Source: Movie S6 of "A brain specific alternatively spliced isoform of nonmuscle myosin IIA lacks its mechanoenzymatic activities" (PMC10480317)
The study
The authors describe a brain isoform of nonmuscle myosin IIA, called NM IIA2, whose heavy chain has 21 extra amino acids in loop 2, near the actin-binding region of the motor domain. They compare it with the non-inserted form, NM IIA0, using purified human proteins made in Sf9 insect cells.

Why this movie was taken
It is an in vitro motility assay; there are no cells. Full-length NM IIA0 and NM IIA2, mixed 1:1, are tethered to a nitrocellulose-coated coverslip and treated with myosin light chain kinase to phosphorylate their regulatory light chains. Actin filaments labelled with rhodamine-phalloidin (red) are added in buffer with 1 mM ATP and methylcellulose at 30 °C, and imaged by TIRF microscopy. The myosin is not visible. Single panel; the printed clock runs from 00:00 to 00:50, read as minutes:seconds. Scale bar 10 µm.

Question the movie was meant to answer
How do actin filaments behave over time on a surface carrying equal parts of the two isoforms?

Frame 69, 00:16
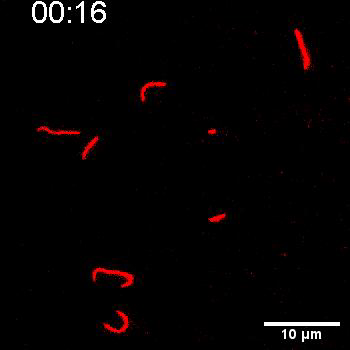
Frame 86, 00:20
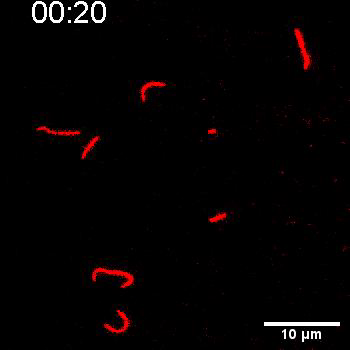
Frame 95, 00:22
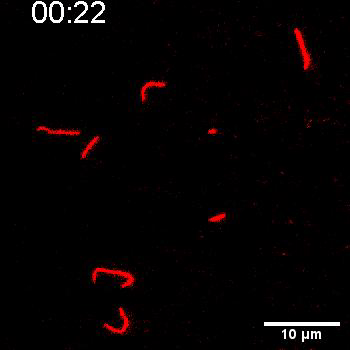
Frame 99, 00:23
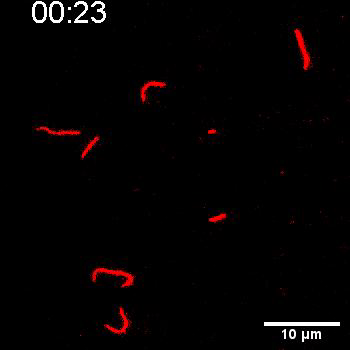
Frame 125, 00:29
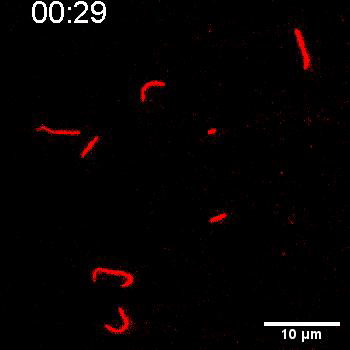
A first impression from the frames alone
A filament shortens at its hook while a small hump grows at the opposite corner, suggesting compression inside one actin filament. Seen: the hooked tip draws in about 0.3 µm. From about 00:32 a localised hump rises at the far corner and persists to 00:50, while the arm beyond that corner does not withdraw. Established: phalloidin-actin over a free span of about 1 µm buckles under a little less than 1 pN, within reach of one or a few heads. Inference: one part of the filament is moved while another is held, so drive and brake may act on the same filament. Nonmuscle myosin is known to buckle actin in contractile networks; here it would come from two isoforms sharing a filament. Relaxation of the stored hook bend could feed the same slack.

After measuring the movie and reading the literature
One actin filament bends where it seems held
On a surface carrying a working and a nearly inactive form of the same myosin, one bracket-shaped actin filament pulls in its hooked end by about 0.3 micrometres while a small hump grows near its other, stationary end; this looks like ordinary buckling of a filament pushed in one place and held in another, but the pushing itself is not shown.

The shapes are real, in one filament. The movie holds 51 distinct images with drift of at most 0.15 pixel. The bracket filament's hook tip draws in by about 307 nm, its other tip stays within 16 nm, and a hump about 200 nm high grows at the far corner. The times were late: the hook withdraws mainly at frames 52-69, and the hump is sustained from frame 90.

The compression reading is only partly supported, and three tests went against it or did not help. The hump holds about 46% of the length lost at the hook. The steps of hook and hump are uncorrelated, r = -0.04. A brightness step near the hook did not move toward the corner. Another filament in the same movie brings its tips 307 nm closer without a clear hump, and filaments on inactive myosin show apparent tip approach up to 218 nm, so the length budget is near the limit of the method. Polarity and motor inhibition cannot be tested here.

What does speak for motor-driven bending is the count across movies. Interior deformation above 60 nm is found in 3 of 6 filaments in this mixture and 3 of 3 in the HMM mixture, but in 0 of 4 on NM IIA2 alone and 0 of 7 on HMM IIA2 alone. Active motors are therefore the likely cause of the bending; these are small numbers, one movie per condition.

A mixture of isoforms is not required. On active NM IIA0 alone, one filament's far end stays still while its other tip advances about 5.8 µm and a loop grows between. NM IIA2 is a plausible holder, because the paper says it tethers actin, but a dead head or surface defect would look the same.

The source paper reports speeds, not shapes, in the passages read, in Figs 3 and 4, and in the supplement; Fig. 5 shows isoform association in cells. The supplement's 2 s interval disagrees with the clock's roughly 1 s per image, so rates may be off by two; distances are not affected. Buckling of gliding filaments pinned by defects or inactive motors is established, as is compression of single actin filaments by unevenly pulling myosin. I rate ordinary push-and-pin buckling at about 60%, two unlinked local events at about 30%. This is a single-filament instance of a known effect, of low interest unless repeated with marked polarity, graded isoform ratios and a dead-head control.

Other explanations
1. Two separate local motor-driven events: the hook is re-bent, and the corner is pulled sideways or peels. For: the hook moves mainly at frames 52-69 while the hump grows to frame 210; no step-by-step coupling; half the length unaccounted for. Against: similar kinks growing at a fixed place in S5. About 30%.
2. Hook tip tilts out of the TIRF field or is mis-tracked. For: total apparent length falls 163 nm, close to errors in inactive controls (S4 filament 9 -116 nm, S3 filament 1 -130 nm). Against: the 307 nm tip shift exceeds the usable controls, and this does not make a hump. A likely contributor; about 7% as the whole story.
3. Drift, focus or codec artefact, or passive thermal relaxation. Against: drift at most 0.15 px; 0 of 11 on inactive isoforms deform above 60 nm. About 3%.
4. The isoform-specific form (drive from NM IIA0, brake from NM IIA2 on the same filament) is a narrower version of the best explanation. Compatible, but not needed: on NM IIA0 alone (S2) 1 filament's right tip advances 44 px (about 5.8 µm) while its far end stays within 2 px and a loop grows between. Dead heads or surface defects would do.

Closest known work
Nearest: PMC12056559 (passages read): simulation of pinned filaments in gliding assays; says surface defects or inactive motors can pin a filament and that early assays used buckled shapes to estimate motor force (1995 work, not opened). Same: drive plus pin on one filament. Differs: simulated, end-pinned, generic motors. What is left as new is only a candidate instance with a splice isoform as the possible pin, in one filament.
PMC3545444 (passages read): a myosin filament's leading end pulls while its trailing end lags, compressing, buckling and breaking single actin filaments. Same: compression within one filament. Differs: synthetic myofilaments, membrane-bound actin, low ATP.
PMC7948409 (passages read): force differences between neighbouring attachment points favour buckling. Differs: HMM and gelsolin.
PMC6494787 (passages read): dead heads act as obstacles to sliding. Differs: the passages returned do not treat buckling.
PMC5524339 (passages read): non-motile mutant mixed with HMM gives intermittent sliding. Differs: no buckling passage returned.
PMC10480317 (passages read) is the source paper.

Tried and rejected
Reference line from the whole-movie average cut the corners and was replaced. Tip readings that failed in dim or crowded filaments were excluded by a length-stability filter; this removes half of the S4 filaments. Bar brightness as a sliding marker was unstable (-3 to +4 px; null -2 px, correlation 0.51). Exact length transfer was tested and not found. Step coupling of hook and hump was tested and not found. In S5 the filament with the clearest kinks (number 8) shows its two tips moving apart by 199 nm, not together, possibly because that movie brightens; S5 filament 1 does shorten, by 210 nm.

